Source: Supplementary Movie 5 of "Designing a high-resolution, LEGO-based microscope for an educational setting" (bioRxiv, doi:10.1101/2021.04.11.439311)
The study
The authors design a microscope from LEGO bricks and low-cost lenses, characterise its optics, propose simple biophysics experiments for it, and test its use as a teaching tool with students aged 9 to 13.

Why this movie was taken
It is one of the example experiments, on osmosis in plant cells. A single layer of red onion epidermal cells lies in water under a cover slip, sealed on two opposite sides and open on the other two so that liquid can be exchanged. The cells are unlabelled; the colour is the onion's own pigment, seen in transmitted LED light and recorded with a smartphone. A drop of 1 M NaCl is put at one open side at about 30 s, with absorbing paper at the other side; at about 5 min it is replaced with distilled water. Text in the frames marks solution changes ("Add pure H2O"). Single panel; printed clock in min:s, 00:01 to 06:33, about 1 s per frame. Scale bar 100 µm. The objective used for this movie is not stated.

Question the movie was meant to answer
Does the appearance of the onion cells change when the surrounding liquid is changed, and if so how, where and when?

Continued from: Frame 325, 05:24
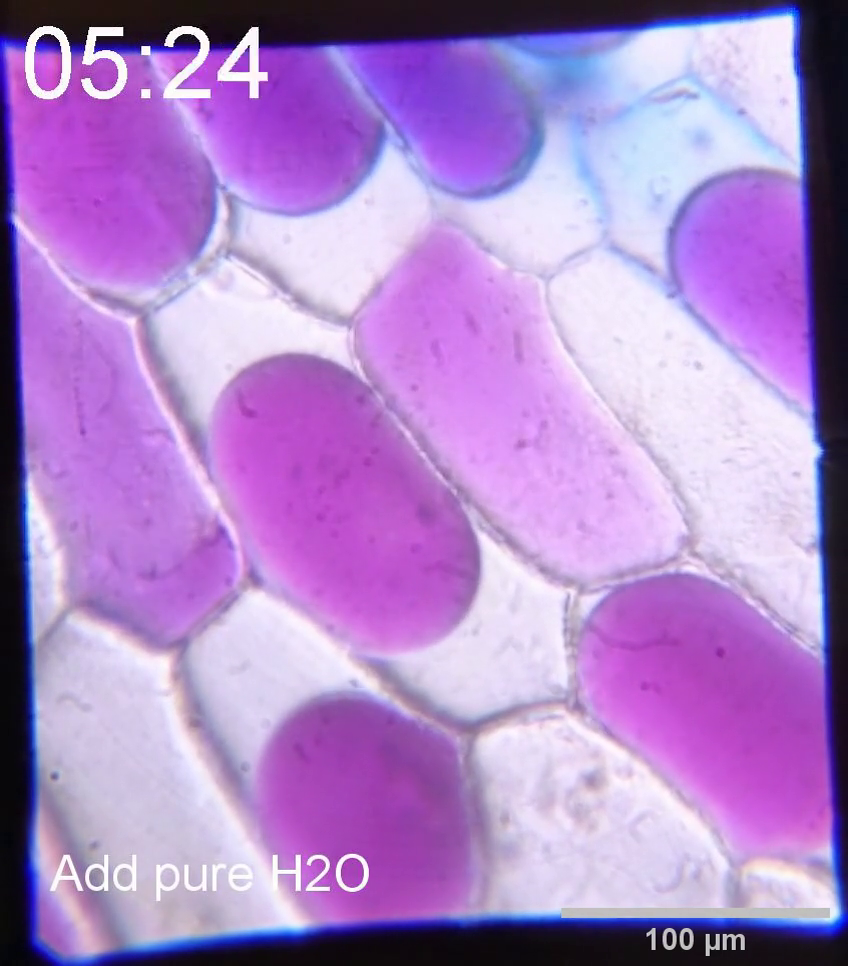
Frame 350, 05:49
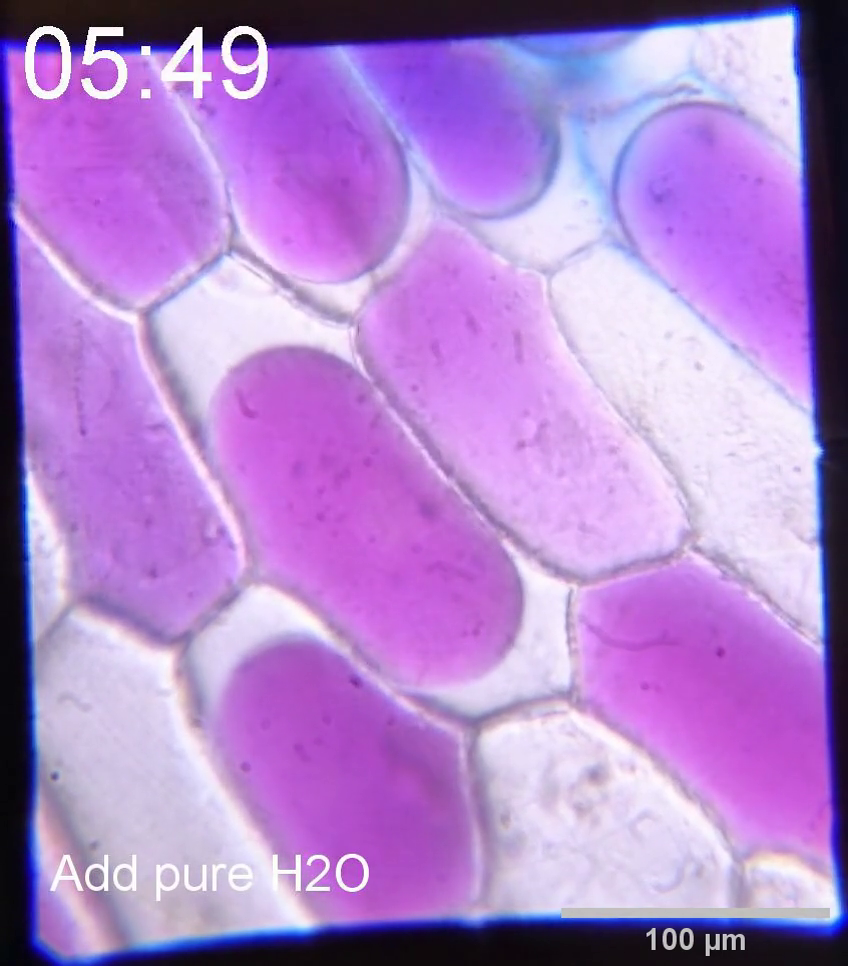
The surviving protoplasts keep taking up water through intact membranes, and the first have refilled their cells. The lower-right and uppermost-left protoplasts fit their visible wall corners again, from about 05:32 and 05:45. Their walls can now resist swelling, so turgor may be returning, though pressure itself is not visible.

The long central protoplast, whose two ends are both visible, lengthens gradually by about 20 µm. Its side walls confine it, so added volume goes mainly into the open ends. Its sap looks somewhat paler, consistent with dilution. The lowest protoplast advances about 20 µm, and the one at the right edge about 30 µm; with their far ends hidden, sliding may contribute. The protoplast between the two upper coloured cells reverses its retreat and advances about 25 µm, mostly after 05:32, so that retreat was not lasting loss of volume.

No further cell shows an abrupt rupture. In the strongly pigmented failed cell, the dark corner patch fades as released anthocyanin evens out. In the small central cell, pale wall to wall, a granular patch roughly 25 µm across becomes visible from about 05:33. It is probably coagulating cytoplasm, perhaps around the nucleus, which would fit death rather than recovery; no nuclear marker is present to identify it.

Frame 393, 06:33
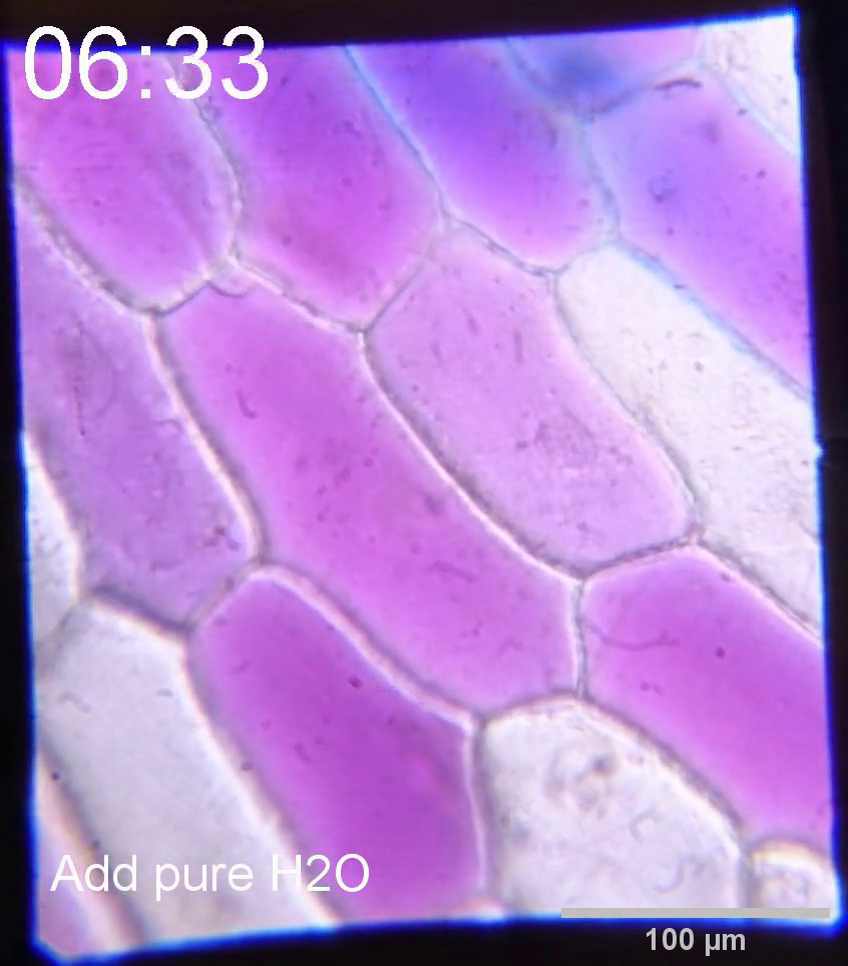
The surviving protoplasts finish deplasmolysis, refilling their cells one after another as water keeps entering through intact membranes. The right-edge and lowest protoplasts regain their wall corners by about 06:03, and the two upper coloured cells beside the failed small one by about 06:10. The long central protoplast is slowest: its lower end meets the wall by about 06:18, and its upper end, the last free surface, broadens into the corners by about 06:30. Its sap pales gradually while staying uniform, which fits dilution rather than rupture. The small rounded body it left at that upper corner when its tether gave way is still there and dents the refilled protoplast, so this shed material has not visibly been taken back in.

Walls can again resist swelling, so turgor is probably rebuilding, although junction shifts of a few micrometres could equally be drift.

Recovery is not complete for the tissue. The two failed cells also look full, but the granular patch in the small one sharpens, and both hold paler, bluer-toned pigment than at the start, more so than their surviving neighbours. Anthocyanin mixed with less acidic contents could do this. Slow escape through walls or membrane remnants may keep it there. Plasmolysis was therefore reversible where membranes survived, and a filled cell alone does not prove survival.

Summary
Each pigmented onion cell holds a vacuole inside a membrane-bound protoplast and a stiff wall. Water crosses the membranes toward the more concentrated side, while anthocyanin stays in the sap and shows the vacuole's outline. At 00:01 the protoplasts filled their walls. After salt was added at about 00:30, the first probable detachment came at 01:05–02:11, and plasmolysis was clear and widespread by 02:50. Wall adhesion first held protoplasts in concave shapes (04:03). From 04:14 to 04:28 attachments gave way cell after cell and the protoplasts rounded up; this fast retreat of their ends was mostly shape change, and thickening bodies can account for much of the deeper pigment.

The central protoplasts were smallest at about 04:22–04:24 and already enlarging by 04:28; the water caption appeared at 04:30, and swelling was plain by 04:43. Most protoplasts refilled their walls between about 05:32 and 06:33, with pigment paling as sap was diluted. Two cells failed instead: the strongly pigmented cell from about 04:54 and the small central cell at about 05:01–05:06. Their pigment spread abruptly, probably through torn membranes. Cells that were colourless at the start showed no clear response.

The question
Yes: the cells' appearance changes with the surrounding liquid, and the movie shows this clearly. Salt pulls the pigmented protoplasts off their walls, corners first, while the walls largely keep their shape (compare 00:01, 02:50 and 04:03). Water reverses this in the surviving cells (04:43 to 06:33).

The timing is only partly answered. Visible separation lags the salt by roughly 35–110 s, but salt arrival at each cell is unknown. The sudden change at 04:14–04:28 could reflect attachments yielding, a new front of liquid or faster playback, and the movie cannot separate these. Swelling starts before the water caption, which itself precedes the stated 5 min, so captions and clock are doubtful guides to rates. Without a non-ionic osmolyte, the movie cannot separate osmosis from salt-specific effects.

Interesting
Two cells fail during swelling, not shrinkage. Too little membrane area may remain after plasmolysis when water rushes back. I am fairly confident of rupture, less of its cause. Membrane and tonoplast markers, with slow versus sudden dilution, would test it.

The small central cell, held at two corners, appears to pinch off a pigmented subprotoplast at 04:18–04:21, which fades to a trace by about 04:50; the parent fails some 10 s later. But the long central cell also leaves a rounded body at its corner, still present at 06:33, and survives, while the strongly pigmented cell fails with no such body seen. Shedding membrane therefore does not by itself predict rupture. How much area each cell lost might; tracking it in many cells would test this.

The failed cells keep pigment wall to wall at 06:33, but both end paler and bluer in tone, and a granular patch about 25 µm across appears in the small one from about 05:33. Anthocyanin may have mixed with less acidic cytoplasm and be escaping slowly, making a dead cell look recovered. I am fairly sure they are dead, unsure about pH and about whether the patch is nucleus or coagulated cytoplasm. Fluorescein diacetate, a DNA stain and colour-calibrated spectra would test these.

